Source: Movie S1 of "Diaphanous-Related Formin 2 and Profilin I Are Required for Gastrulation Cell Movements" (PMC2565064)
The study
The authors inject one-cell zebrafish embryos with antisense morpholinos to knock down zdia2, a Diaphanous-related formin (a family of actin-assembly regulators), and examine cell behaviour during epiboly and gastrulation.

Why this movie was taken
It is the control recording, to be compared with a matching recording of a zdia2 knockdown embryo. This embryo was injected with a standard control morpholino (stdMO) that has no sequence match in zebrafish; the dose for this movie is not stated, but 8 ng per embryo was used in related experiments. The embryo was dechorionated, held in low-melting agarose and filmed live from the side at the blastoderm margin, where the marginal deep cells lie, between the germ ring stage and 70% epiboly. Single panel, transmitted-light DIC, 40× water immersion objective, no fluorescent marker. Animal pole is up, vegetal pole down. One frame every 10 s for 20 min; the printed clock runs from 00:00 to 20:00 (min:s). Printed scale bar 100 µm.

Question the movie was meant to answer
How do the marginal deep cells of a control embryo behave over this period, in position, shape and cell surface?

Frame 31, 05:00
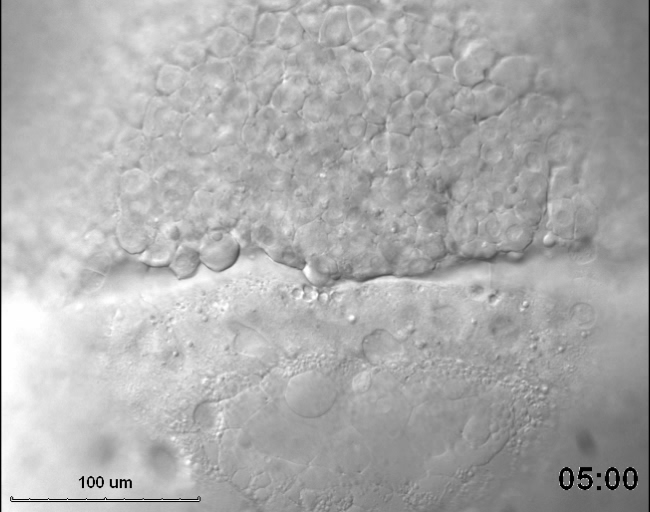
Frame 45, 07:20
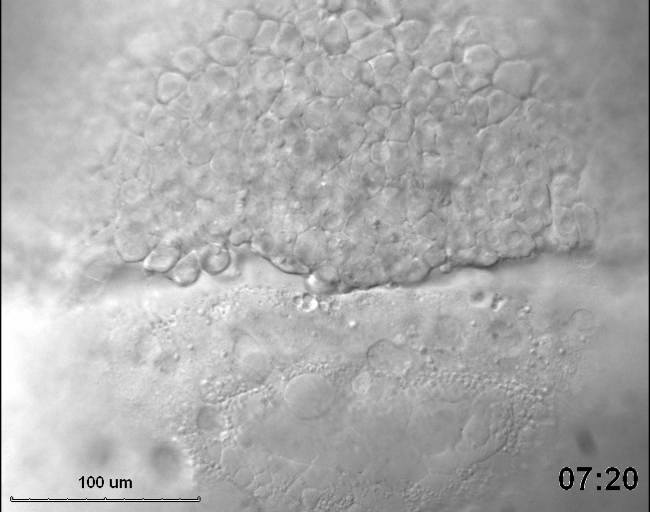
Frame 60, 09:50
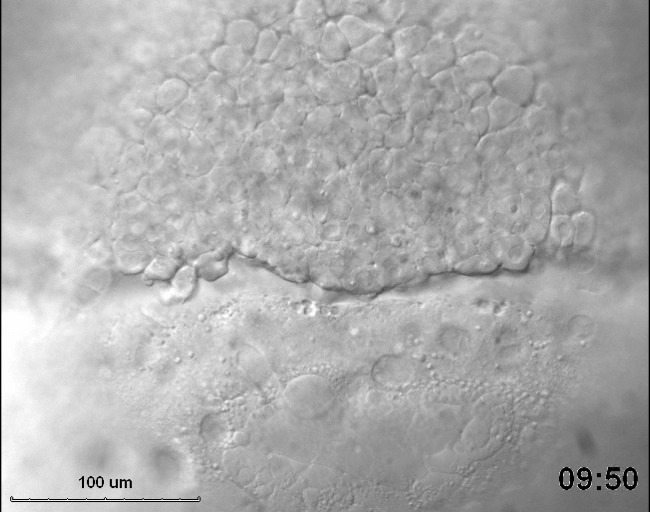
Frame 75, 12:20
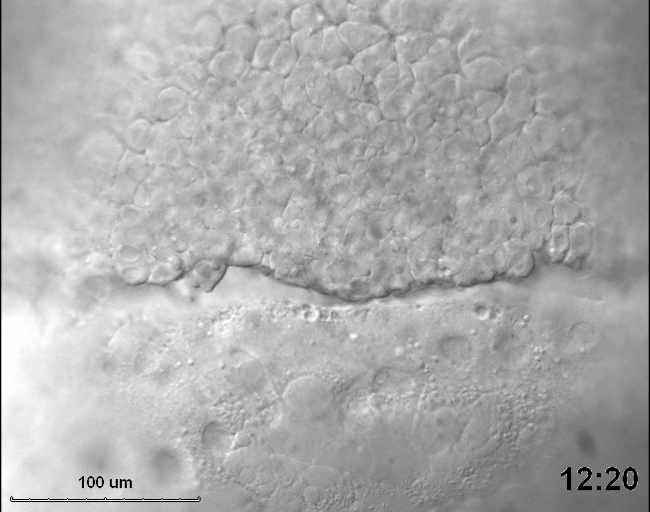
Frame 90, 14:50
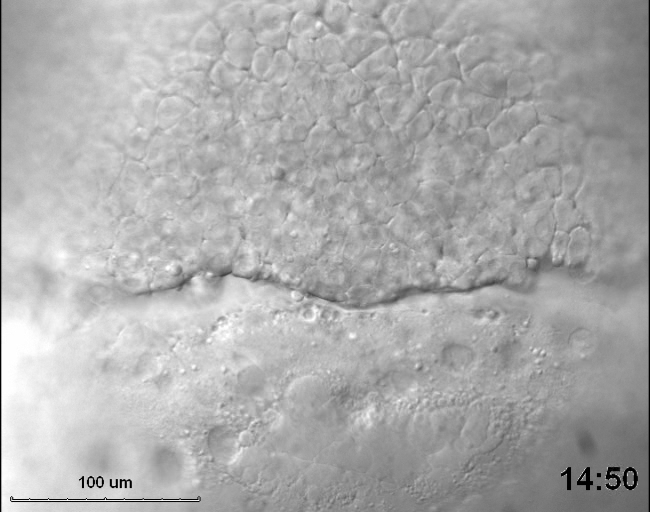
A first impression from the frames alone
Two neighbouring cells pass one after the other through a similar sequence: pointed tip, rounding or lobe, then loss from the focal plane. Seen: the first cell has a corner pointed at the yolk cell at about 04:30-06:50, grows a pale lobe from about 08:10, draws into a round pale body by about 10:40 and fades by 12:20. The adjacent cell, formerly the spherical one, then points toward the yolk cell at about 12:20-12:30, rounds up near 13:00-13:10, throws out a hemispherical lobe at 13:20-13:40 and blurs out by 14:50. Yolk granules stay sharp both times. Inference: the loss order runs cell by cell toward the notch, as if loss of one cell frees a contact and triggers the next, or as if each cell tugs on the substrate, lets go, blebs and then dives. Known: mesendoderm cells internalize individually at this margin. Two cells in one embryo could match by chance, and direction in depth is unknown. The second sequence is also faster than the first.

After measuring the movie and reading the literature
Blebbing edge cells leave the focal plane separately
In one control zebrafish embryo, three cells at the edge of the spreading cell layer each changed shape and then left the plane of focus; two were neighbours, but this fits the known blebbing-then-ingression habit of such cells, and nothing shows that one departure triggers the next.

Depth cannot be tested in this movie: there is one focal plane. What follows is about cells leaving focus at the blastoderm margin of one control embryo.

The two events are real. Cell 1 is pointed at 04:00-07:00, forms a pale lobe from about 08:00, is a round pale body at 10:50 and is gone by about 12:30. Cell 2 is V-shaped at 12:30, forms a smooth lobe at 13:20-13:40 and blurs from 14:00. Their yolk-facing rims fall from 32 to 6 and from 38 to 6, while a tracked yolk granule stays near 19-24 after frame 64 and tissue contrast shows no step. No frames are repeated or spliced.

A third cell, at the notch, left first. Dense frames show it pointed at about 01:40-02:00 and with a lobe at 03:10-03:30, though that lobe may be a neighbour's; it was covered by about 10:00. This corrects my earlier statement. It strengthens the shared shape sequence (3 of 3 exits, one less certain) but breaks the proposed order toward the notch.

Several results go against a trigger or a diagnostic sequence. Of three traceable exit-neighbour pairs, one was followed by loss. The left neighbour kept a corner, budded repeatedly and stayed to 20:00. The sharpness measure also dipped for that staying cell. Cell 2 had corners and small blebs minutes before its final lobe, and its identity across 06:20-07:50 is uncertain. With 8-15 cells at risk, an assumed range because the central margin could not be segmented, an adjacent pair among three exits is expected by chance in 37-64% of draws.

In control movie S3 one membrane-labelled cell makes repeated rounded blebs and leaves the confocal plane. No clear exit was seen by eye in knockdown movies S2 and S4.

The simplest reading, inferred rather than shown, is that separate cells bleb and ingress; passive overriding by the advancing sheet is the main rival. Cause and mechanism are untested, and blebbing was not counted blind in leavers versus stayers.

The source paper counts blebs and cites killifish ingression preceded by blebbing. Its Fig 6B even shows cell 1's lobe, unarrowed; Fig S3 shows similar blebs. It does not score exits. The nearest paper opened, PMC12273642, shows by 4D imaging that lateral marginal cells bleb frequently shortly before ingressing. The behaviour is therefore known. The only new element would be a neighbour relay, resting on one pair and unlikely.

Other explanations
1. Passive overriding by the advancing sheet on a curved yolk, about 20%. For: cells move vegetally about as far as the margin and end under it; the notch cell faded slowly as the margin closed over it. Against: rims of cells 1 and 2 blur while still exposed in the gap.
2. Tug, release, bleb, dive as a causal cycle, about 7%. For: pointed ends in 3 of 3 exits, one strand and one dot left by cell 1. Against: remnant in 1 of 3; no force or adhesion readout; L has a corner and stays.
3. Neighbour-triggered relay, about 6%. For: cells 1 and 2 adjacent, about 2.5 min apart. Against: the notch cell left first; only 1 of 3 traceable neighbour pairs followed. An adjacent pair among three exits is expected by chance in 37-64% of draws for 8-15 cells at risk; this range is assumed, because the central margin could not be segmented into cells. The ablation test cannot be run here.
4. Other, about 5%: cell death (cells stay smooth; one dot is not fragmentation) or mis-tracking. Mitosis in depth may explain only the sphere's shrinkage at 06:20-07:50; no furrow or chromosomes seen.
Refocus or splice as the main cause: excluded.

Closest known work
Nearest, opened: PMC12273642. Zebrafish lateral-margin mesendoderm cells start frequent blebbing (more than 5 blebs in 3 min) shortly before ingressing, in 4D. Same: tissue, stage, bleb-before-ingression. Differs: labelled transplanted cells with known depth; no ordered exit of neighbours in the passages read. It also summarises Giger & David 2017 and Pinheiro et al. 2022 (neither opened): non-autonomous ingression, leaders pulling followers.
PMC2565064 (source, opened): blebs counted, killifish precedent cited; exits not scored.
PMC4029171 (opened): chick single-cell ingression amplified by a Nodal-dependent community effect. Differs: chick epithelium, hours, not a minute-scale contact relay.
PMC2994655 (search abstract only): mesendoderm progenitors use blebs, filopodia and lamellipodia.
Left as new: only the possible neighbour relay, 1 pair, unsupported.

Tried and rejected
Disc-averaged gradient: contaminated by neighbouring outlines, did not separate exits. Rim sharpness: falls for exits but also dips for a cell that stays. Radius of cell 2 at 06:20-07:50: ambiguous. Lateral-edge views to calibrate defocus sign: only qualitative. My first statement that the notch cell lacked a tip and lobe: rejected after dense frames. Counting margin cells for the chance test: failed, outlines merge centrally. S3's first decoded frame carries a late clock (07:51), so the S3 sequence is read only from frame 5.

